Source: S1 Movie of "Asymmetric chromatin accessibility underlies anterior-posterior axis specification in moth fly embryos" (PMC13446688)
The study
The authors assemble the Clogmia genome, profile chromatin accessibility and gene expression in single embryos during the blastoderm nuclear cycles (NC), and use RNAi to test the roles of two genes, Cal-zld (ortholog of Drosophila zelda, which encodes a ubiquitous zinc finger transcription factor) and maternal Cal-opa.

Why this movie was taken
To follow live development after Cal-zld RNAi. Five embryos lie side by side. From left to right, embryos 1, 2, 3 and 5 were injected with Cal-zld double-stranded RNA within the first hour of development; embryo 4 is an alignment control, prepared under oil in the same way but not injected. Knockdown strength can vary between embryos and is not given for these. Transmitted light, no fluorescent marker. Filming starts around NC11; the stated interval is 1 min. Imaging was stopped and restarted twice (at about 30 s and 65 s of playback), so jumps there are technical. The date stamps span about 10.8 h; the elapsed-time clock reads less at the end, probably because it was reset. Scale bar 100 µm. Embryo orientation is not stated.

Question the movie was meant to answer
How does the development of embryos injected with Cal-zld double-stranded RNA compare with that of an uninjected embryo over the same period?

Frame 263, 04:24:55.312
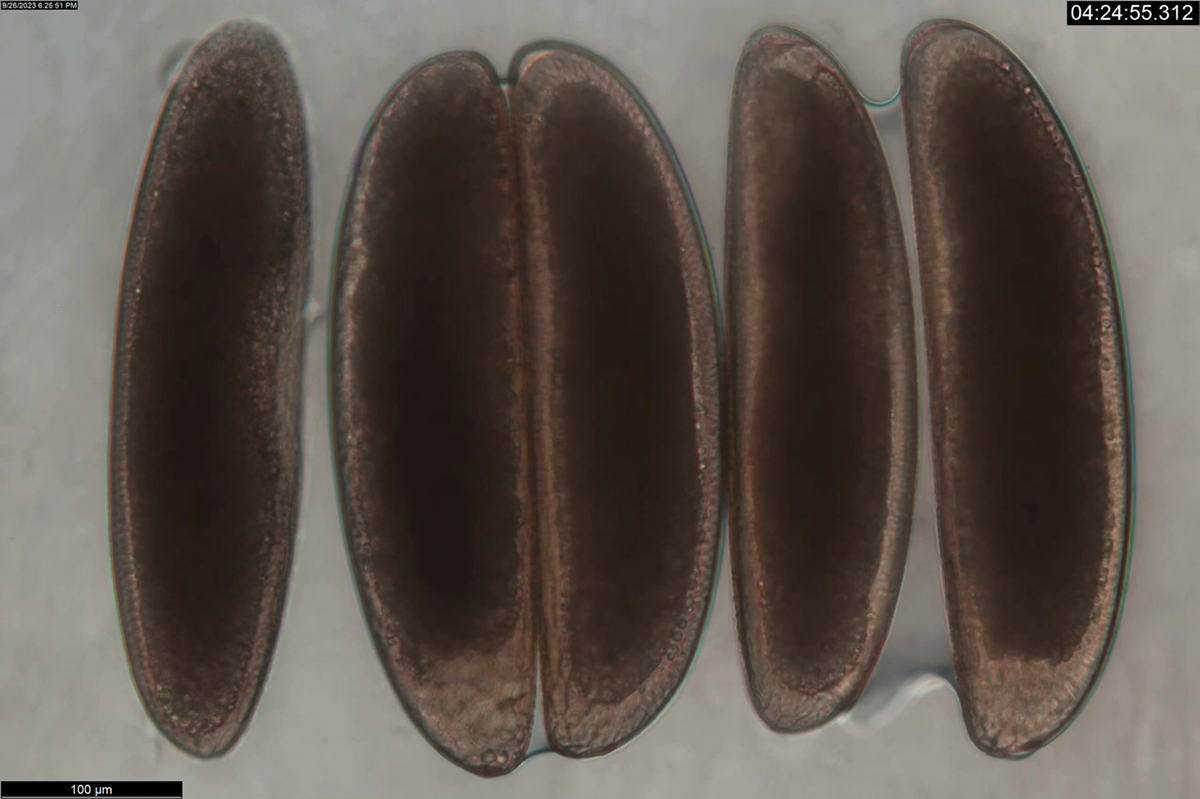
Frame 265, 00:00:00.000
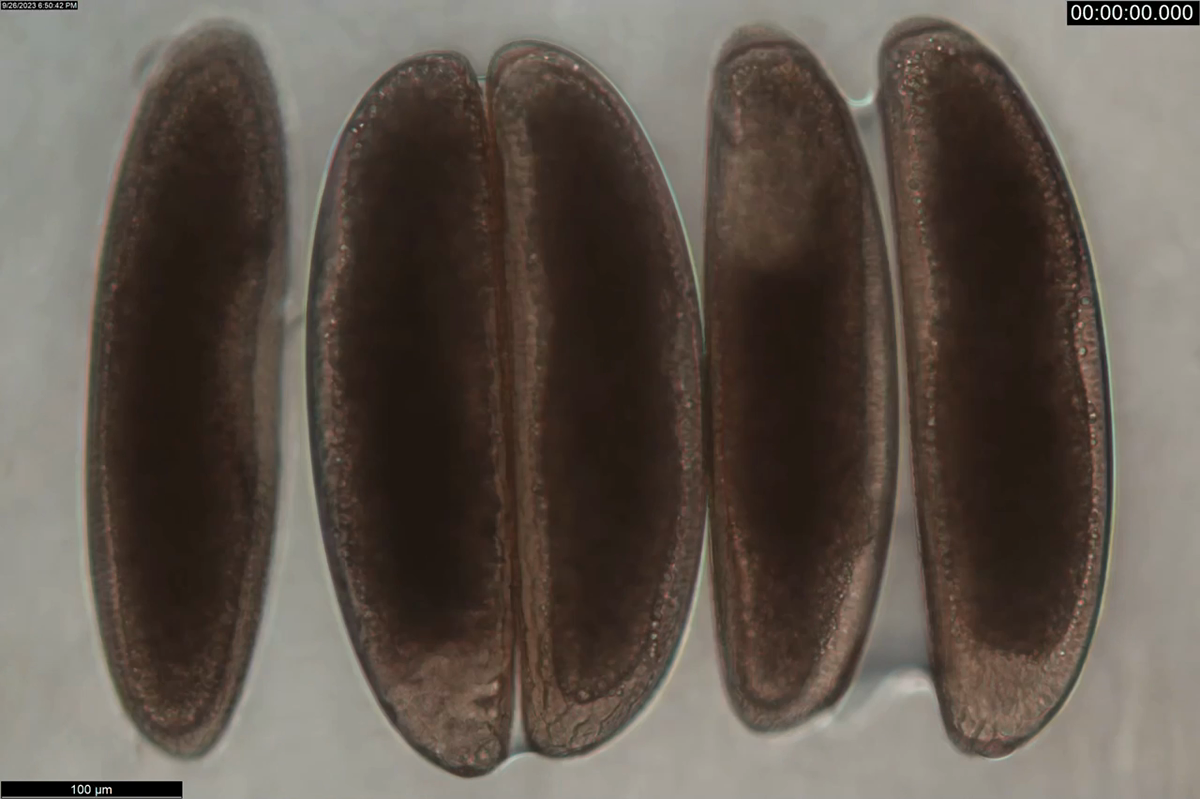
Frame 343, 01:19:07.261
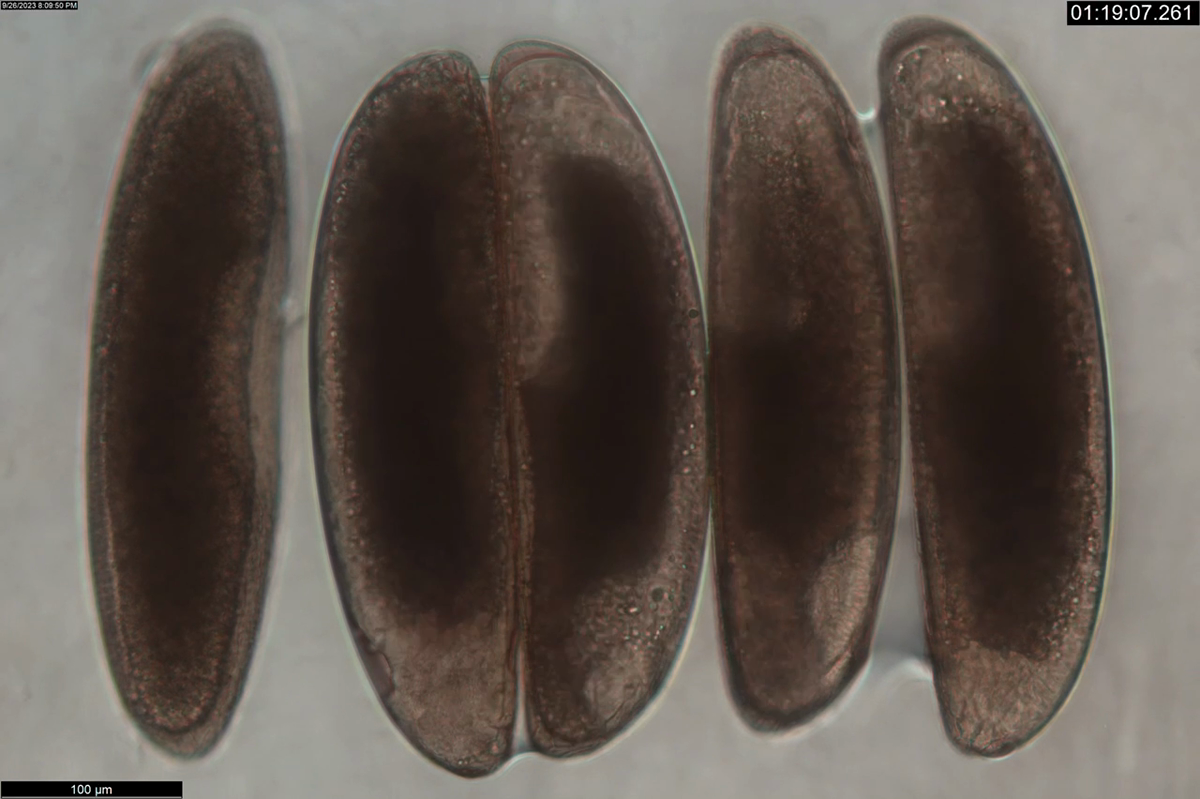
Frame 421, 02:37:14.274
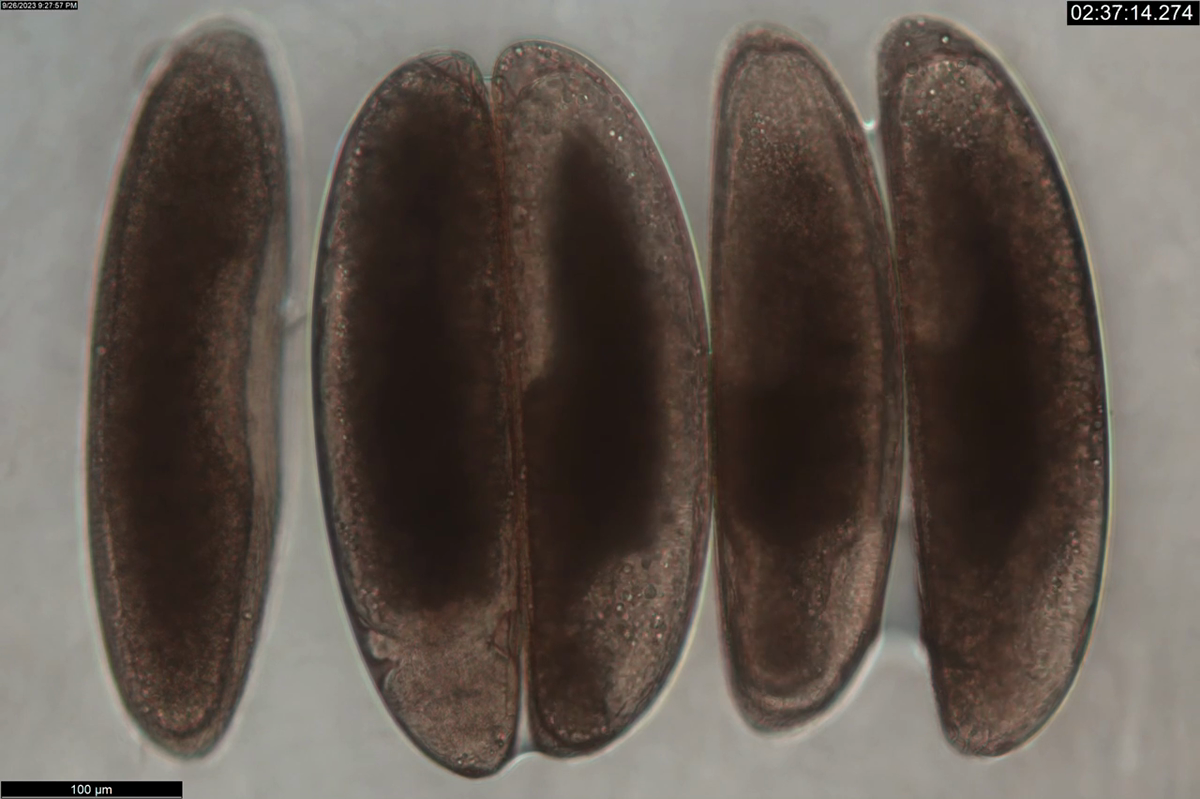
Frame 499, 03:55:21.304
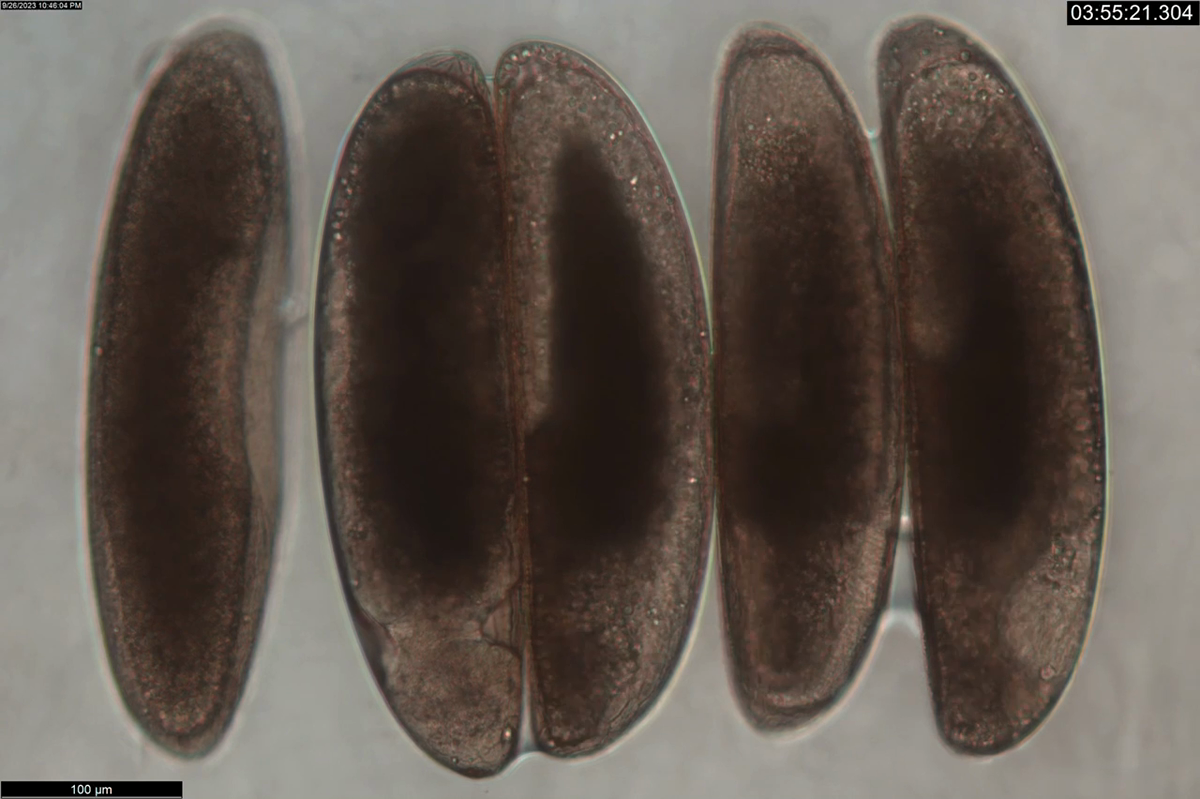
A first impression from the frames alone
Cal-zld RNAi embryo 5 runs its two ends on different delays: about 1 h at one end, about 3 h at the other. In control embryo 4 yolk has cleared and a band has formed at both ends by the start of the second clock. Embryo 3 repeats both, each roughly an hour late (first pocket from about frame 291, opposite pocket by about frame 338). Embryo 5 makes the first pocket about an hour late too, but its rounded pocket at the other end, on the same side as the control's, appears only near frame 445 and is distinct by about frame 484. A uniform slowing would delay both ends alike. Inference: head-end morphogenesis may be more sensitive to Cal-zld loss than posterior invagination, or injury acted locally at that end. The tissue identities are not resolved, so the late pocket could be separated cytoplasm.

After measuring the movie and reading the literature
One embryo's head end lags its tail end
In one of the two zelda-dsRNA moth-fly embryos that gastrulated in this movie, the tail-end movement ran about 1 hour later than in the single uninjected embryo, while an inward movement at the presumed head end ran about 2 hours late, at a pole that already looked abnormal; the cause is untested.

What cannot be tested comes first. The film has no control-injected embryo, no knockdown value for its embryos, no stated injection pole and no axis marker. The cause of any lag is therefore open, and the claim rests on 1 of 2 injected embryos that gastrulated, compared with one uninjected embryo.

In normal moth-fly development two movements occur in the same stage at opposite ends: the germband pushes forward from the tail along the dorsal side, and ventral head cells fold inward as the serosal folds pass. Embryo 4 shows a pale front coming down the left side from the top, halting about 43% of the way, and a pocket with a sweeping fold at lower right. I infer that the top is posterior and the lower right is ventral head.

I corrected the clock from the date stamps, since 25 minutes are missing before frame 265. The front reaches 40% of egg length at 5.03 h in embryo 4 and at 5.90 h in embryos 3 and 5. The lower pocket reaches half brightness at 5.10, 6.00 and 7.00 h. Embryo 3 is thus the control shifted by 0.9 h at both ends, while embryo 5 has a lag of 0.9 h at one end and 1.9 h at the other. Bottom-minus-top offsets are 4, 6 and 66 minutes. A cleft on the same face begins about 2.3 h late in embryo 5, with elongated cells converging on it, so the structure is cellular. Against this, embryo 5 brightens slowly: at a 10% threshold its lag is only about 1.3 h, and one of 12 boxes gave 8.2 h. The asymmetry is real but its size depends on the landmark, and 3 h is too large for the onset.

The lagging pole had a bleb and droplets from the start and a yolk-free cap of 68-82 µm, against 42-59 µm in the control. A local defect there is my best guess. It is not proven: embryo 3 has droplets too, embryo 2 has a deep cap yet fails at both ends, and cap loss and pocket rise overlap rather than follow in order. A greater need for Zelda at the head is possible, but knockdown was found in only 5 of 20 tested embryos, and in a beetle and a bug the posterior suffers more.

The passages read in the source paper report only failed cellularization and abnormal development. The nearest paper opened, the Clogmia staging scheme, describes both movements and large timing variability but no separation of them. What is new is one embryo, unexplained.

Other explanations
1. Head-end events need more Cal-Zld than posterior ones (first reader), about 0.2. For: the 66-min offset in E5, a possible partial knockdown. Against: E3, also injected, shows none; knockdown was found in only 5 of 20 tested embryos, so E5 may not be knocked down; in Tribolium and Rhodnius zelda loss hits posterior regions harder.
2. General poor health after injection, later events slipping more, about 0.15. For: preblastoderm mortality 56% injected against 27% uninjected; E2 fails at both ends. Against: the E5 top end keeps E3's schedule.
3. Readout: part of the late brightening is the old yolk-free cap being displaced to the right as yolk fills the tip, about 0.1 as the main cause. For: cap loss and pocket rise overlap; threshold and box position change the E5 time by 0.7 h or more. Against: the cleft, which does not depend on yolk brightness, is later still.
4. Ordinary embryo-to-embryo variability or a slightly different view, about 0.05. For: the staging paper stresses high timing variability, which could also cover the common 0.9 h lag. Against: the offset is measured within each embryo.

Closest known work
Nearest opened: PMC3883683, Clogmia staging. Same: germband extension and ventral head invagination belong to stage 8, and timing is very variable. Different: no perturbation, no separation of the two ends. What is left as new is one embryo with a 66-min offset.
PMC5515446 (opened), zelda RNAi in Tribolium and Rhodnius. Same: impaired cellularization and regional defects. Different: the posterior is hit while anterior parts can form; no two-pole timing in the passages read.
PMC6783274 (opened), cited injection protocol: gives no pole for dsRNA injection in the passages read.
Abstracts only: PMC3197689 (Zelda and temporal coordination of gene networks); PMC6231767 (Megaselia serosa must decouple from the yolk to spread).
Searches in checks gave nothing closer; the search covers open titles and abstracts only.

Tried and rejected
Rejected 'about 3 h' as the onset lag (1.9 h by half-rise, 2.3 h by cleft, about 1.3 h by 10% rise). Rejected the claim that both control pockets exist at f265. Rejected separated cytoplasm as the sole content of the E5 pocket. Withdrew my own earlier statement that the pocket appears only after yolk has refilled the tip: the traces overlap. Front timing in E4 at 20-30% of egg length failed because the front passed near the gap. Single-box top-pole time for E5 (5.40 h) was noisy. Bright-texture comparison of the tips in frame 1 not used: boxes included background and, for E1, the scale bar.

